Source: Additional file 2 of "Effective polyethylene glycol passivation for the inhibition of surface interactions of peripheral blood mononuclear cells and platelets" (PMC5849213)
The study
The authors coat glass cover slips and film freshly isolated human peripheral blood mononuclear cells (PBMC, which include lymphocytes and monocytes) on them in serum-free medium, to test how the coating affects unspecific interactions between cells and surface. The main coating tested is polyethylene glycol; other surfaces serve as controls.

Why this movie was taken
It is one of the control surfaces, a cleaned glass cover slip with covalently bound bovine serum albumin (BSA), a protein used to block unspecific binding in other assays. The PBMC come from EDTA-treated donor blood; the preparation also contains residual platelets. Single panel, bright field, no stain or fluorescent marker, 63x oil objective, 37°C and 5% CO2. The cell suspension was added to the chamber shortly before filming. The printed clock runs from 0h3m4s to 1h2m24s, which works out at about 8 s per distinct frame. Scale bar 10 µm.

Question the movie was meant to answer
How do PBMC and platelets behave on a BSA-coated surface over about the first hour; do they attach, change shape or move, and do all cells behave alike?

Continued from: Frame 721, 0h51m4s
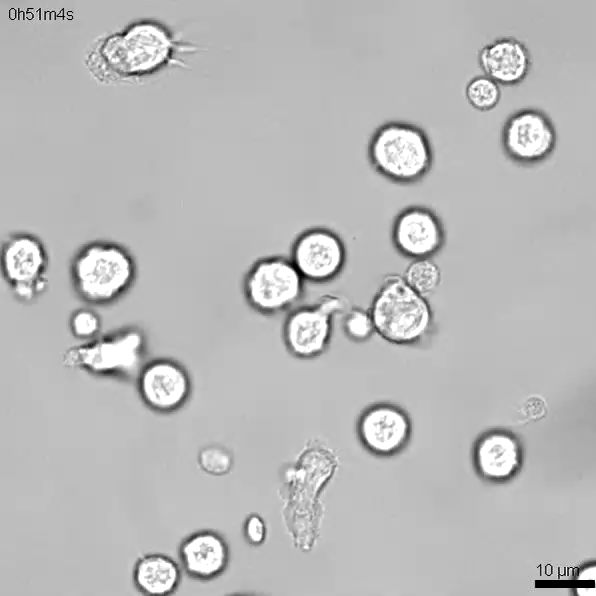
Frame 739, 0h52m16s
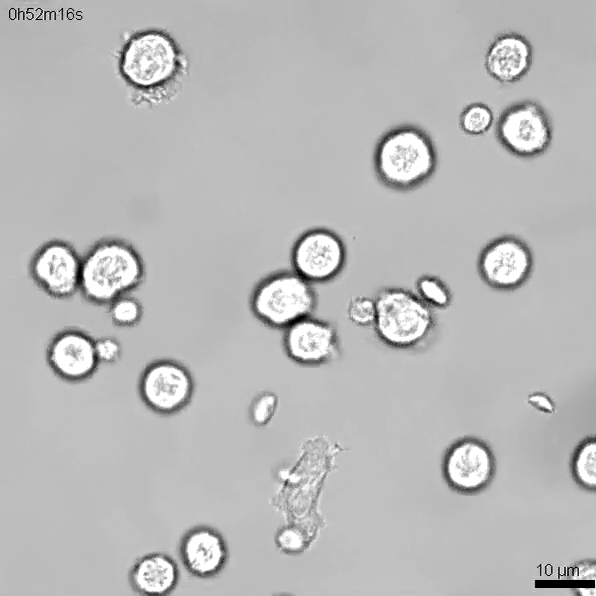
The uppermost large cell, probably a monocyte, loses its polarity and stops crawling. It withdraws its front by about 51m36s and rounds up with a dark outline; its rear fibres are gone by 52m8s. A ruffled lamella meanwhile forms roughly at right angles to the old front, so contraction has probably overcome the old adhesions while actin polymerisation opens a new side. The lowest cell thins and gains jagged edges but hardly moves, and a passing platelet lodges at its rear. The central cell loses its teardrop point without spreading.

On the left, the branched amoeboid cell rounds up on the glass by 51m52s as its blurred lobe shrinks to a knob, probably through contractile flow. The cluster cell also pulls in its process.

Three round cells each drift about 15 µm the same way, while other round cells stay put, so roundness alone does not mean detachment. The pale platelet also stays while turning edge-on at 52m8s, supporting a tether.

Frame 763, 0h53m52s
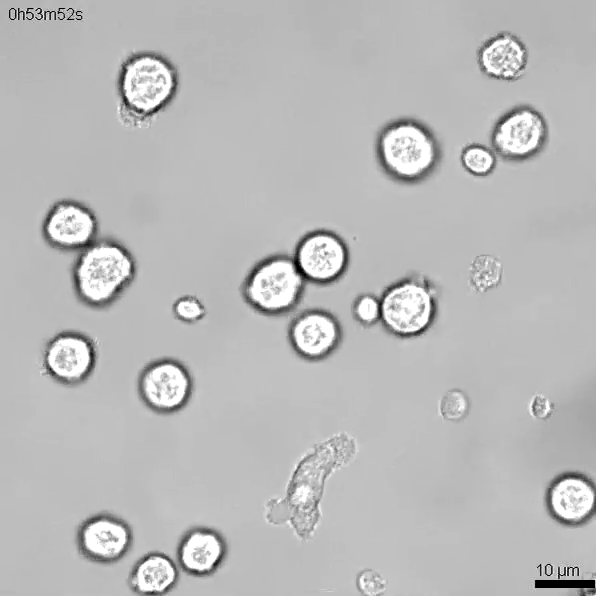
The uppermost large cell, probably a monocyte, repolarises rather than simply stopping. Its body moves about 4 µm toward the new lamella, roughly at right angles to its earlier path and across the drift, so traction probably persists under this small front even though the body stays round. The lamella lengthens, then shortens by 53m52s as the body catches up.

The lowest cell replaces its jagged front with a smooth, rounded lobe, and a second lobe appears at its side from about 53m4s, again probably competing actin fronts. The platelet at its rear leaves within a minute, so that hold was weak.

The stalled pale platelet stays put, turning between edge-on and face-on. A thin thread points upstream at 53m4s–53m20s, strengthening the tether idea, while another platelet drifts about 32 µm toward it, blurring at 52m32s as it probably lifts over the lowest cell's front. One central-cell companion detaches and tumbles, still unspread, as its host regains a dark outline.

The amoeboid cell on the left loses its knob, and the lowest cluster cell rounds up and separates from its neighbour, probably through cortical contraction and loose adhesion.

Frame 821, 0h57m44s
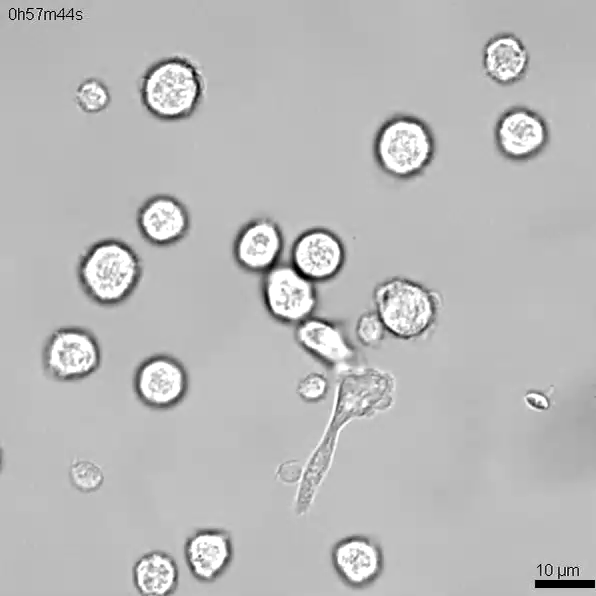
The lowest large cell, probably a monocyte, now grips the albumin well enough to crawl across the drift. Its front fans, splits into lobes by about 56 min, then resolves to one and advances about 11 µm. Its rear gains only 4 µm, so the cell stretches into a slender trailing body, probably because rear adhesion resists myosin.

The front reaches the small-cell cluster between 57m4s and 57m44s, and the nearest round cell elongates toward it, joined by a bright, blurred bridge. That partly revives contact as a trigger, though pulling would look the same.

The uppermost cell reverses: its old lamella vanishes by 55m4s, another opens on the opposite side by 56m24s, and the body follows about 4 µm before the lamella retracts. The central cell loses its dark outline behind blebs and ruffles, so it is probably flattening again.

On the left, a round cell leaves its large neighbour and drifts about 30 µm to the cluster; a newcomer brushes past the same neighbour. The tethered platelet stays put, turning edge-on, while others drift past.

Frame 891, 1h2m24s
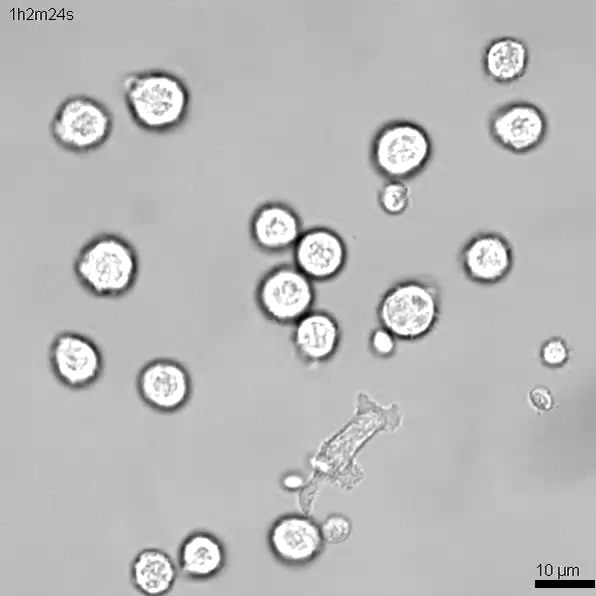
After an hour, the albumin still gives the large cells, probably monocytes, only temporary grip. The lowest holds its front near the cluster until about 59 min, while its rear re-extends about 4 µm as a ragged tail, perhaps along a retraction fibre. The front then pulls back about 5 µm, one corner drawn to a point toward a probable platelet at 1h0m8s–1h0m32s, and the body gathers in the middle, opening notched and side lobes by 1h2m24s. Myosin has probably released the front while actin starts competing protrusions. The central cell's renewed flattening was short-lived: it has a dark outline by 58m32s. The uppermost ruffles on its upstream side and edges 2–3 µm against the drift.

The small cell that met the lowest's front loses that contact by about 58m32s yet stays branched and lobed until about 1h1m, then rounds up. It still touches its cluster neighbour and, at times, the central cell's companion, so pulling is not excluded, but its own contractile cortex probably does most of the work. Another small cell deforms around its cluster neighbour, lets go after 1h0m8s and drifts about 27 µm, while a newcomer takes its place.

Free platelets drift past unspread, and the tethered one still turns in place. Albumin thus limits firm, lasting attachment without stopping monocyte spreading or amoeboid shape change.

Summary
The system is a contest between actin-driven spreading, contraction and weak adhesion to albumin. Round leukocytes settle from about 3 min, and the larger ones, probably monocytes, begin extending lamellae at 3.5–4 min. By 9 min spreading is already cyclic: weakly held edges are withdrawn, probably by myosin, and then re-extended. Some cells turn protrusion into crawling. The uppermost large cell moves about 18 µm against the drift at 46–51 min, then rounds up. The lowest stays flat through most of the hour, crawling intermittently and changing fronts. Others round up, and by 1h2m24s only the lowest is clearly spread.

Smaller cells, probably lymphocytes, mostly stay round. From about 14 min a few elongate, pinch, branch and round up again, sometimes partly off the glass, with little apparent grip. Flow contributes to their longer journeys. Probable platelets tumble past without lasting spreading; one briefly grows spikes (about 26–28 min) and one stalls from about 49 min to the end, turning in place as if tethered.

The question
The movie answers this partly. Cells do interact with the albumin: large cells spread, ruffle and crawl (7–17, 23, 42–51 and 54–62 min), but most grips fail, as the rounded cells at 33m52s and 1h2m24s show. Cells do not behave alike. Many small cells stay round, some in place for tens of minutes; others deform or drift, and platelets rarely hold. Albumin therefore permits monocyte-like spreading while giving little lasting anchorage.

Cell types are inferred without markers, adhesion strength was not measured, and drift obscures some migration. In the companion movies, broad flat cells on cleaned glass stay spread for over an hour, whereas cells from EDTA blood on polyethylene glycol stay mostly compact. Albumin appears intermediate, but one field per surface cannot show how typical this is.

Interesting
1. Spreading cells may not all be monocytes. The uppermost cell's interior looks lobed at 3m4s, so a contaminating neutrophil is possible. Confidence is low: its crawling, about 3.5–5 µm/min, matches human monocytes on flat surfaces, about 4 µm/min (PMC4848558), and healthy-donor preparations held only about 0.4–1.6% low-density granulocytes (PMC8416421). Live CD14, CD3 and CD66b labelling with a DNA dye would decide.

2. Some round cells resist the drift without spreading. The smooth partner of the original pair shifts less than about 2 µm between 3m4s and 1h2m24s, while similar cells float past. Small adhesions or microvilli could hold it. I am confident that it stays, but not why. Calibrated flow, interference reflection imaging and integrin blockade could test this.

3. Small cells branch and pinch, then round up, sometimes soon after touching a neighbour. Cortical contraction is likely, and strong grip seems unnecessary, since cells on polyethylene glycol also branch and pinch. Contact as a trigger is doubtful because some deform without it. Myosin inhibition with photostable para-nitroblebbistatin, and imaging isolated versus paired T and B cells, would separate these.

